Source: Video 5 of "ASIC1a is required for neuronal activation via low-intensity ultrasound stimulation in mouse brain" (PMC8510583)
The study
The authors ask whether low-intensity ultrasound can act on neurons of the mouse brain and which mechanosensitive ion channels might be involved, using mouse brain tissue, cultured cortical neurons and a transfected cell line.

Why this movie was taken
It tests one candidate channel, ASIC1a, in Chinese hamster ovary (CHO) cells, which the paper says contain no endogenous ASIC1a. Two recordings are shown side by side: left, sham-transfected control cells; right, cells transfected to overexpress mouse ASIC1a (labelled in the frame). Cells are loaded with the calcium dye Fura-2. Colour shows the 340/380 nm fluorescence ratio on a spectrum scale: purple is the lowest ratio, red the highest; a higher ratio means more intracellular calcium. Ultrasound is guided to the cells by a micropipette (600 mVpp input, 10% duty cycle, 3 s), a setting that produces both ultrasound pressure and acoustic streaming. A dashed line marking the pipette tip appears when the ultrasound generator is turned on. Frame interval and scale are not given.

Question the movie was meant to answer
Does calcium change in CHO cells around ultrasound stimulation, when and in which cells, and does it differ between the two panels?

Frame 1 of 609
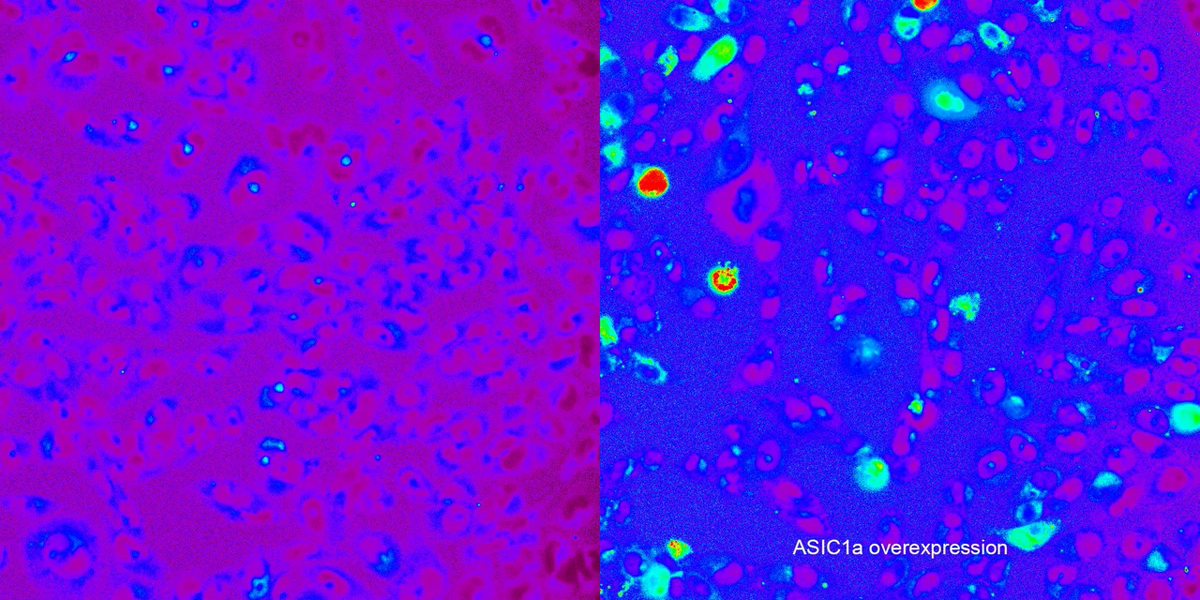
The CHO cells in both dishes are at baseline: no dashed pipette line is present, so the ultrasound is still off. Such cells normally hold cytosolic calcium near 100 nM, against millimolar calcium outside, by pumping it out across the plasma membrane and into the endoplasmic reticulum. Any channel opening, store release or membrane damage would therefore raise the Fura-2 ratio. ASIC1a is a trimeric, proton-gated channel that carries mainly sodium and, in some studies, a little calcium. The experiment asks whether pressure or streaming shear can engage it without an acid stimulus, and whether cells lacking it stay silent.

Nearly all control cells rest at a low ratio, with slightly higher perinuclear patches and small bright puncta, perhaps dye trapped in organelles. In the ASIC1a dish most cells are also low, but a scattered minority already sit high, and a few rounded ones are near the top of the scale. These may be strongly expressing cells with a calcium leak, or cells stressed by transfection or dying; the frame cannot distinguish these, nor show which cells express the channel. The cell-free background also differs between dishes, so each cell's change from its own baseline will be more informative than absolute ratios.

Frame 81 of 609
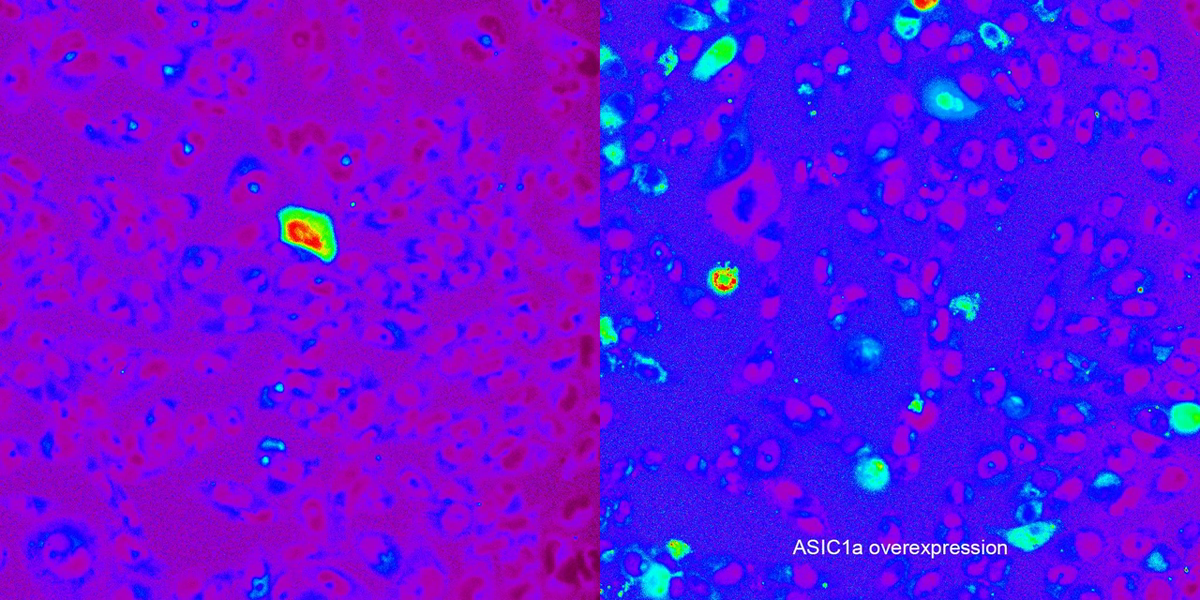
Calcium homeostasis is failing or being reset in single cells while the ultrasound is still off. One control cell, low at the start with a slightly higher crescent beside its nucleus, fills with calcium throughout its body and keeps climbing to the top of the scale. This sustained, cell-wide rise probably reflects store release followed by calcium entry, or a membrane leak. Its neighbours stay at baseline, so no calcium wave spreads through shared junctions or released ATP. CHO cells lack endogenous ASIC1a, so the channel is not needed for such an event.

In the ASIC1a dish, one of the rounded, high-ratio cells steadily falls to a moderate or low ratio, while another nearby stays high. It may be pumping calcium out again, or losing dye as its membrane fails; the ratio alone cannot tell. Most other cells in both dishes hold steady, so the baseline includes rare spontaneous changes that a stimulus effect must exceed in number and timing.

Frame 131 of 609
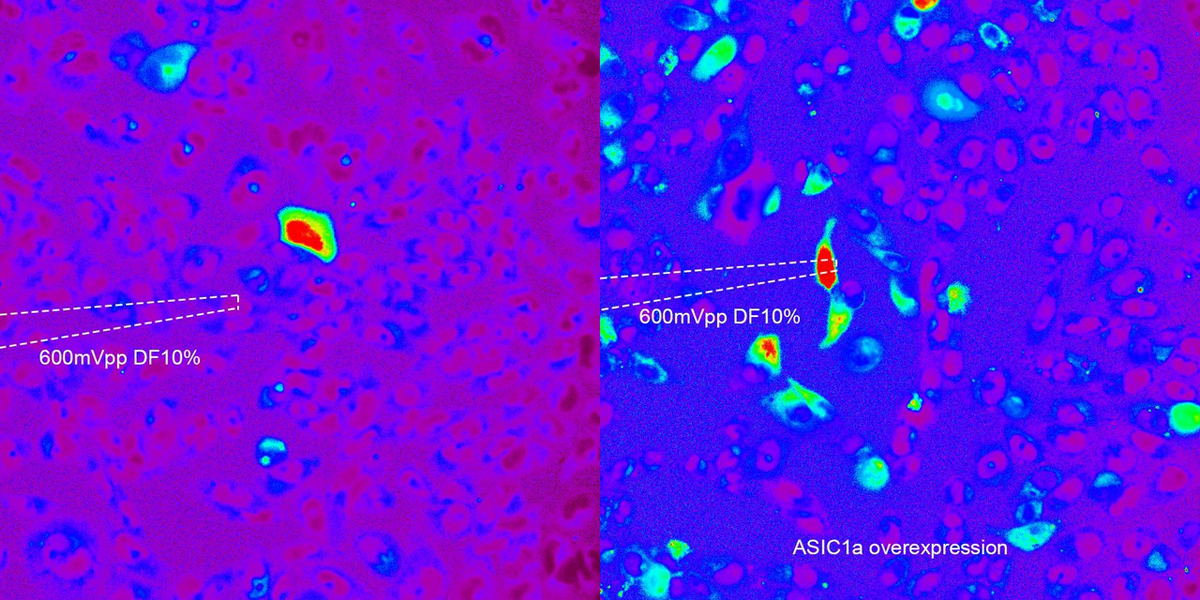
Ultrasound now drives calcium up in a cluster of ASIC1a-dish cells around the pipette tip. They are flat before the pipette outline appears, still low when it does, and rise together at the next refresh of the ratio image, ten frames later. The cell at the tip and one beneath the shaft climb close to the top of the scale, while others farther out join later or rise less. Distant cells and many nearby ones stay unchanged, fitting a local mechanical stimulus and perhaps uneven channel expression. ASIC1a is mainly a sodium channel, although homomeric ASIC1a also lets some calcium through (PMC12839368), so its opening is probably amplified by store release or other entry routes; ATP spreading between cells could also contribute.

Control cells show no step at onset. A small cell near the tip is faintly raised, but it was already creeping up before the ultrasound, as were a distant cell that now fills with calcium and several others. These rises are therefore probably spontaneous.

The rounded, high-ratio cell under the ASIC1a pipette vanishes after onset, probably swept off by streaming, which supports its having been dying and loosely attached.

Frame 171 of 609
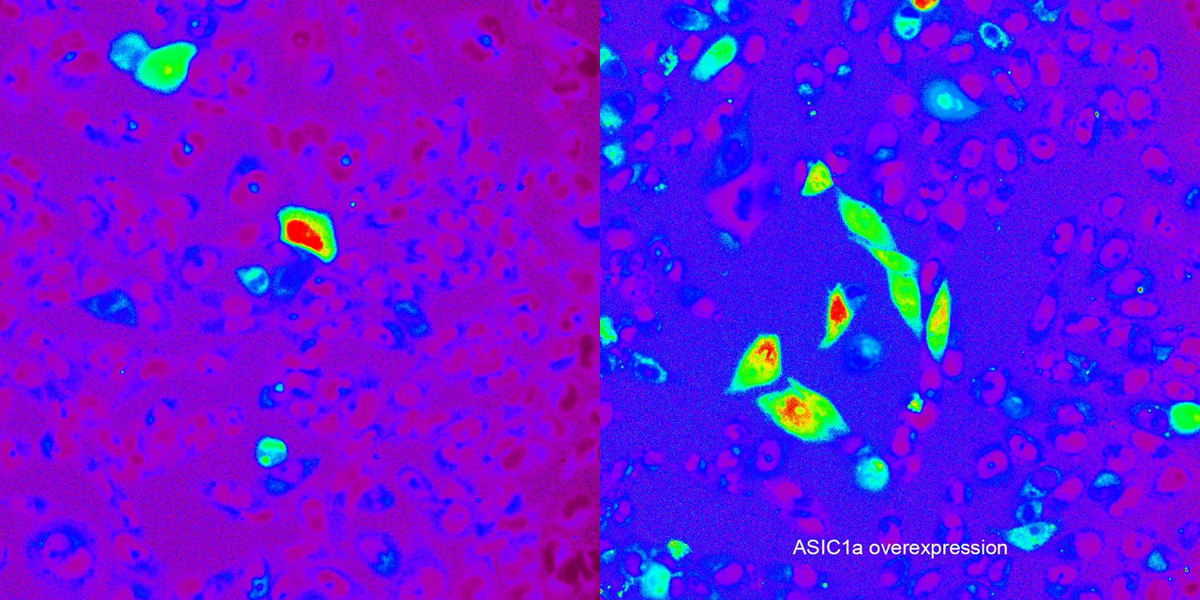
Calcium keeps rising in most of the ASIC1a-dish responders after the ultrasound ends, so the response outlasts its trigger. Once the pipette outline is gone, the two cells below the shaft, the upper chain cells and the spindle-shaped cell beside the chain climb further, while the lowest chain cell levels off. Two small patches flanking a large low-ratio cell above the shaft rose with onset but fade almost completely, through quick recovery or loss of those thin cells. Several responders fill from the side facing the pipette: the far pole of the smaller cell below the shaft and the spindle cell's lower half catch up later. This suggests a local start that spreads by diffusion and probably store release, sustained by calcium entry, with membrane damage as an alternative.

The cell at the tip, the highest responder, disappears while the ultrasound is still on, as does a rounded cell beyond the chain. Streaming probably tore them off, though rupture with dye loss would look similar, so the tip cell's rise may partly reflect injury.

Control cells on either side of the pipette and below it also rise, but smoothly, along slopes that several had begun before the ultrasound. A distant pair does the same. These rises do not count as evidence for an ASIC1a-independent ultrasound response.

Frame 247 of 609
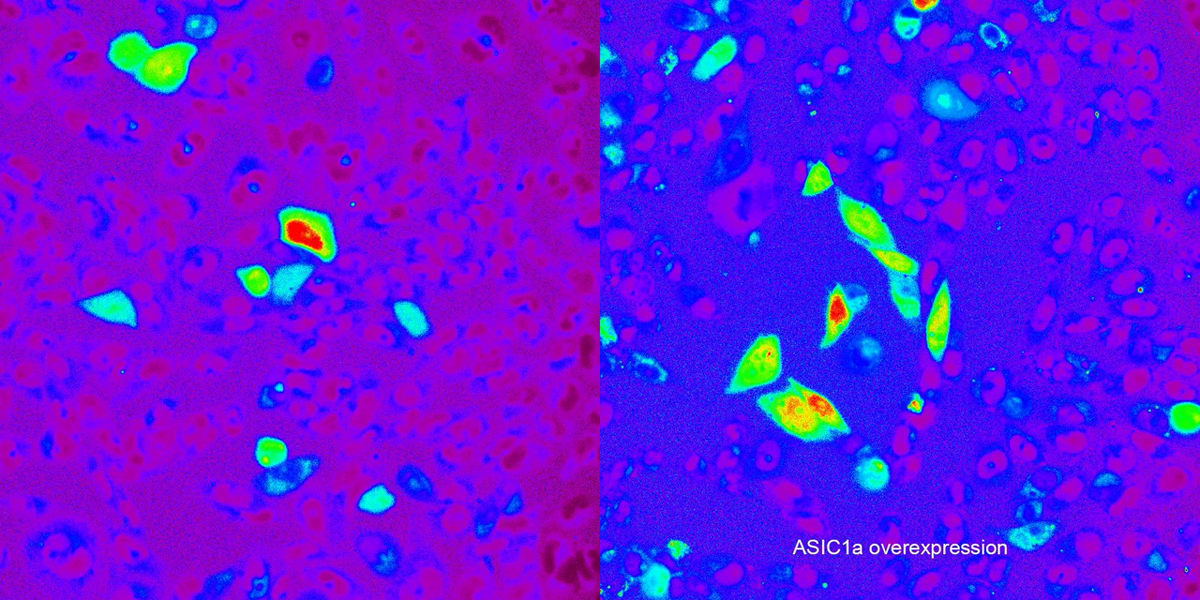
Control cells without ASIC1a now take up or release calcium in growing numbers, long after the ultrasound stopped. The small cell beside the saturated one climbs to a high-intermediate ratio, its neighbour follows, and separate cells to either side and farther below fill throughout their bodies, while most of the dish stays at baseline. Several of these cells, including those flanking the pipette, were already creeping up before the ultrasound and have simply continued. They differ in onset and slope and are scattered over the dish, so spontaneous activity or a stress shared by the dish, perhaps from ultraviolet excitation, is likelier than a delayed ultrasound response. The route could be store release, store-operated entry or a membrane leak.

In the ASIC1a dish, the early responders have reached a plateau and some begin to recover. The farthest cell of the chain from the tip, the lower cell of the chain and the smaller cell below the shaft decline, consistent with calcium pumping, while the spindle cell stays high and one side of the large cell still rises. A rounded cell touching the one just below the tip fills slowly, so a late neighbour is recruited here too.

The ratio image refreshes only once every ten frames, so steps shared by both dishes carry no biological meaning.

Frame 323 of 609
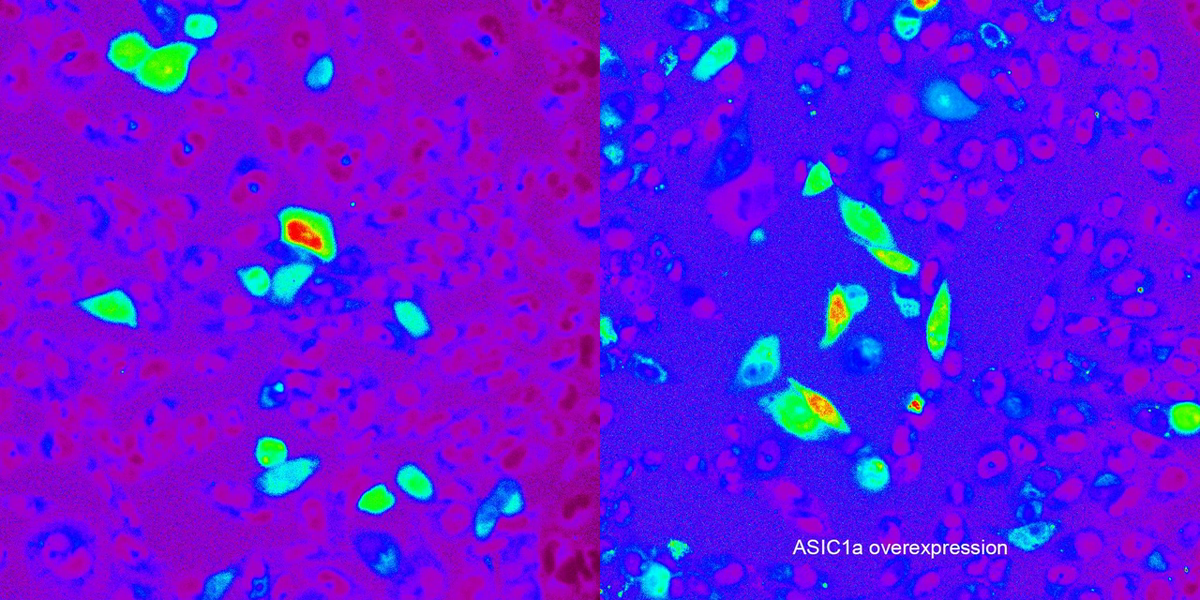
Calcium clearance now outpaces entry in most of the ultrasound-responding ASIC1a cells, so their response is a long but largely reversible transient. The smaller cell below the shaft falls furthest, the lowest chain cell is nearly back to baseline, and the chain and spindle cells ease down more slowly. Gradual, unequal decay fits plasma-membrane and endoplasmic-reticulum pumps working at different loads, and argues against gross membrane rupture in these cells. One side of the large cell stays high, and a small compact cell nearby, raised from the start, climbs to the top of the scale, perhaps because it is injured.

Control cells do the opposite: several scattered cells, including those at the far edge of the dish and two low in the field, rise slowly and out of step. The saturated cell has barely begun to ease, its small neighbour starts to recover, and a low group touching them just begins to rise. This spread is not centred on the pipette, so spontaneous activity or stress from ultraviolet excitation remains the simplest reading.

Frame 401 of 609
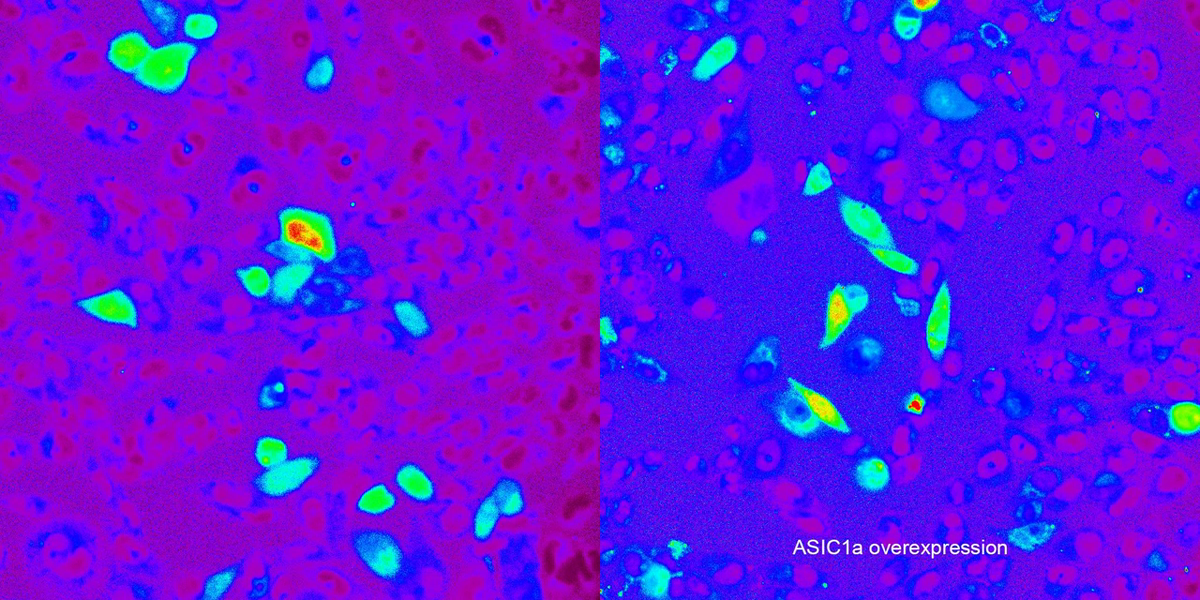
Calcium clearance continues in the ASIC1a responders. The smaller cell below the shaft nears baseline and, like the large cell, regains a nuclear region lower than its surroundings, as at rest. The chain and spindle cells decline more slowly, so pumps are still outpacing entry at cell-specific rates. The persistently high "side" of the large cell is probably a separate, overlapping cell: it declines too, but the boundary stays sharp, whereas free calcium within one cytoplasm should even out. The compact cell stays near the top of the scale, still suggesting injury.

In the control dish, the low group beside the saturated cell keeps rising gradually, while a large cell and a pair low in the field climb independently. The small cell in that group, which had been recovering, rises a second time and turns down again. A repeated rise fits renewed store release or entry better than a lasting leak. The group's contact makes local ATP release, junctional signalling or shared stress possible. The saturated cell eases a little further. These late rises lack the ASIC1a cluster's prompt timing after ultrasound onset.

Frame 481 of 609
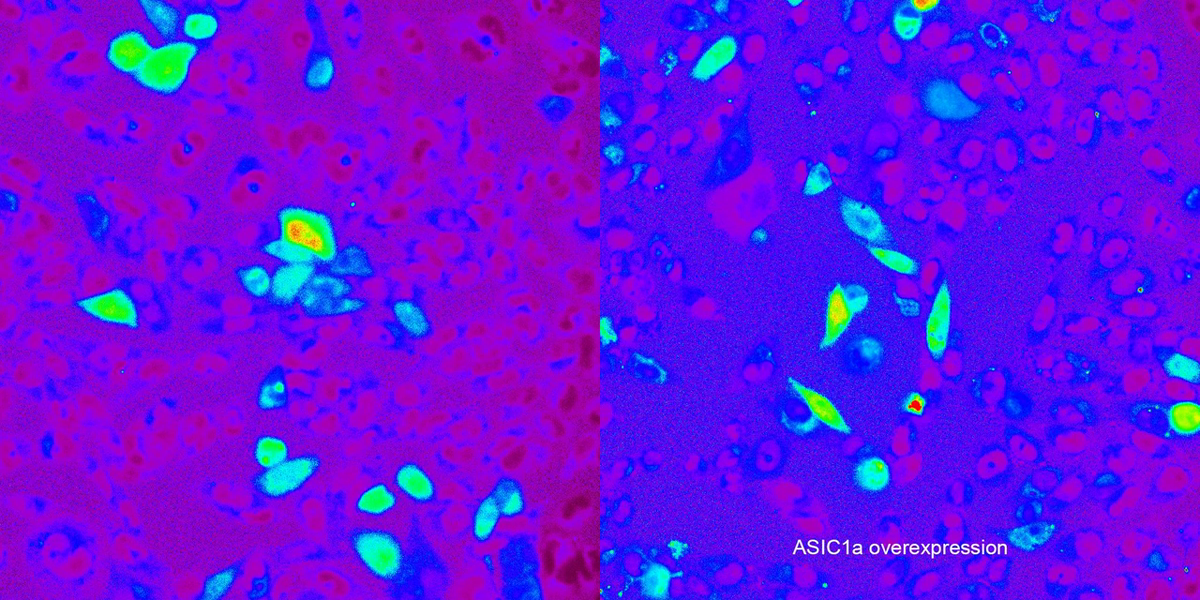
Pumping keeps restoring calcium in the ASIC1a responders. The smaller cell below the shaft is now hard to tell from resting cells, and the large cell beside it drops to a low rim around its nucleus. The overlapping cell falls more slowly and stays well above it, which strengthens the reading of two separate cytoplasms. The chain cells decline at different rates, the spindle cell eases only slightly, and the compact cell stays near the top of the scale, so it is probably injured.

A cell at the far edge of this dish, beside one that is already high, rises late and quickly. It is too late and too distant to be a direct ultrasound response, so sporadic rises occur with ASIC1a too.

In the control dish, the saturated cell goes on easing and the small cell near it falls from its second rise, while the adjacent group rises only modestly. The large cell low in the field climbs further, and scattered cells near the edges leave baseline. This turnover without a common focus fits spontaneous activity or cumulative stress, including from light exposure.

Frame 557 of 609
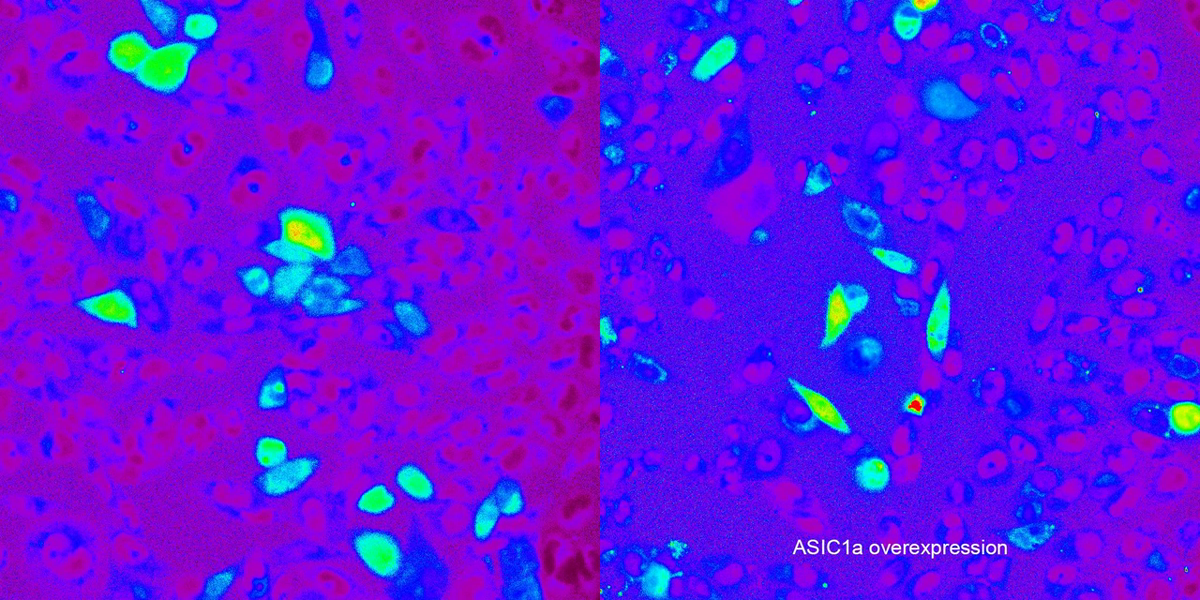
Calcium clearance now dominates in the ASIC1a dish. The upper chain cell falls until its nuclear region is again lower than the surrounding cytoplasm, as it was in the large cell earlier. The lower chain cell and the spindle cell ease more slowly, so pumps are still winning at cell-specific rates long after the ultrasound. The compact cell stays near the top of the scale, still suggesting injury.

The cell at the far edge that rose late now drops quickly to near baseline, while its high neighbour stays high. It therefore fired a short, self-limited transient, probably release from stores followed by rapid re-uptake and extrusion. That makes a lasting membrane leak unlikely there, and its much faster course differs from the slow decay around the pipette.

In the control dish, the once-saturated cell declines gradually and the adjacent group holds almost steady, while a few low cells, including one at the lower edge, creep up slightly. With no new cluster around the pipette, these drifts still fit sporadic activity or stress.

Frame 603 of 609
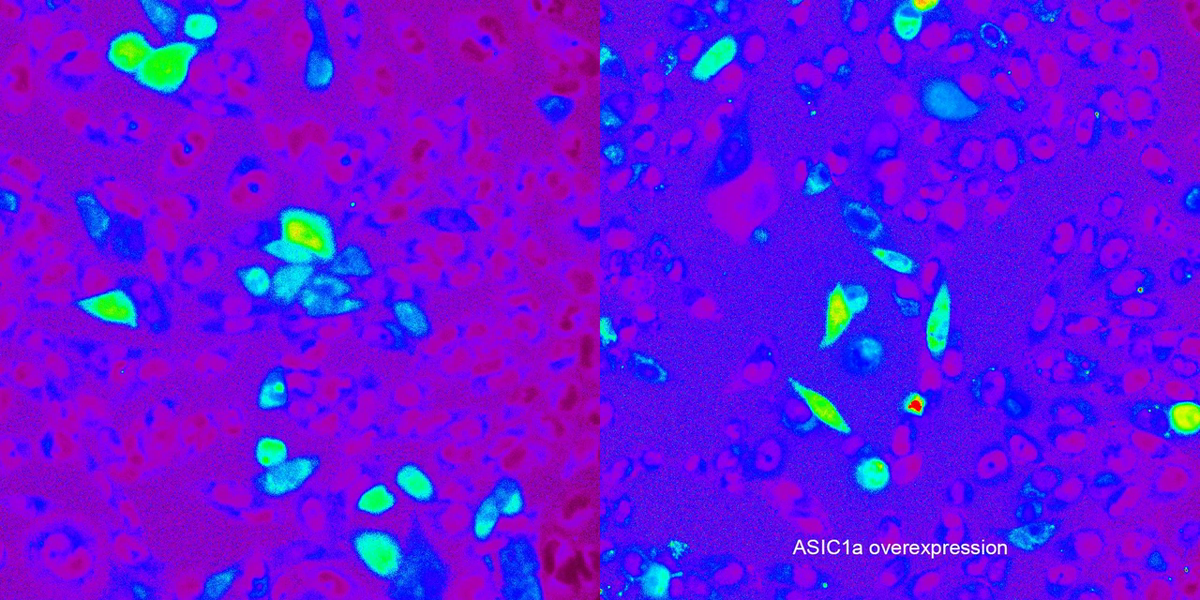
Both dishes are now close to a slow steady state, with calcium handling differing only at the level of single cells. In the ASIC1a dish, the spindle cell beside the former pipette position eases a little further and the other responders barely change, so pumps still slightly outpace entry there. The far-edge cell that fired late finishes returning to baseline while its neighbour stays high, supporting a self-limited transient. The compact cell remains near the top of the scale, with no sign of recovery.

In the control dish, the once-saturated cell declines a little more. A previously low cell away from the pipette area, touching a moderately raised one, fills gradually through its body. This could reflect local signalling or shared stress, but its lateness argues against a direct ultrasound effect.

Across this single pair of recordings, the prompt, pipette-centred rise appeared only with ASIC1a. That fits channel involvement but does not prove it, given the detached cells and unknown expression.

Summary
CHO cells keep cytosolic calcium low by pumping it out and into stores, so the Fura-2 ratio reports the balance between entry, release and clearance. Before ultrasound (frames 1–110), most cells were low, although the ASIC1a dish held a high minority, one control cell rose to the top of the scale and several other control cells began to creep up. At the first image refresh after ultrasound onset (frame 121), a cluster of ASIC1a-dish cells around the pipette began to fill with calcium, and most kept rising after it ended (frame 171). The cell at the tip and some rounded cells disappeared, probably torn off by streaming. Store release and secondary entry probably extended the response. From about frame 247, several responders recovered at different rates, and two below the shaft were near baseline by frame 481. The cell just below the tip, the overlapping cell, the spindle cell and some chain cells were still raised at frame 603. Control cells rose gradually and out of step from before the ultrasound until the end, without a step at onset.

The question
The movie answers partly. Calcium changes in both dishes, but differently. With ASIC1a, nearby cells that had been flat rise promptly and strongly around the pipette (frames 121–171), while distant cells do not. In controls, the brightest cell had risen before ultrasound (frame 81), and the faint rise near the tip (frame 131) had also begun before it. Control rises are scattered, and by frame 603 they cover about twice the area that rose in the ASIC1a dish at its peak, so timing and position, not the total amount of raised calcium, separate the dishes. One late control group lies just beyond the former tip, so a slow ultrasound effect cannot be excluded there. The prompt local difference is clear. Its attribution to ASIC1a is not: there is one dish per condition, expression is unseen, no blocker is shown, and some cells detached.

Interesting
1. Some ASIC1a-dish cells filled first on the side facing the pipette and kept rising after ultrasound stopped (frames 121–171). A local start amplified by stores or store-operated entry could explain this. Confidence is high for the direction and prolonged signalling, low for mechanism. Test with calcium-free medium, thapsigargin, and an ASIC1a blocker or pore mutant.

2. Control cells were active without a link to ultrasound onset: some began to rise before it, a touching group near the former tip was recruited late (frames 305–481), and one small cell rose twice. Spontaneous store release, released ATP, junctional signalling or light stress could cause it. Confidence in the rises is high, in any cause low. Test with sham-stimulated dishes, reduced excitation, apyrase and gap-junction blockers.

3. The strongest early ASIC1a responder disappeared, and responders that stayed recovered unequally (frames 131–603). Injury may raise calcium in some cells, while reversible signalling dominates in others. Confidence is moderate. Test by imaging a membrane-impermeant dye and tagged ASIC1a together, and by separating pressure from streaming.

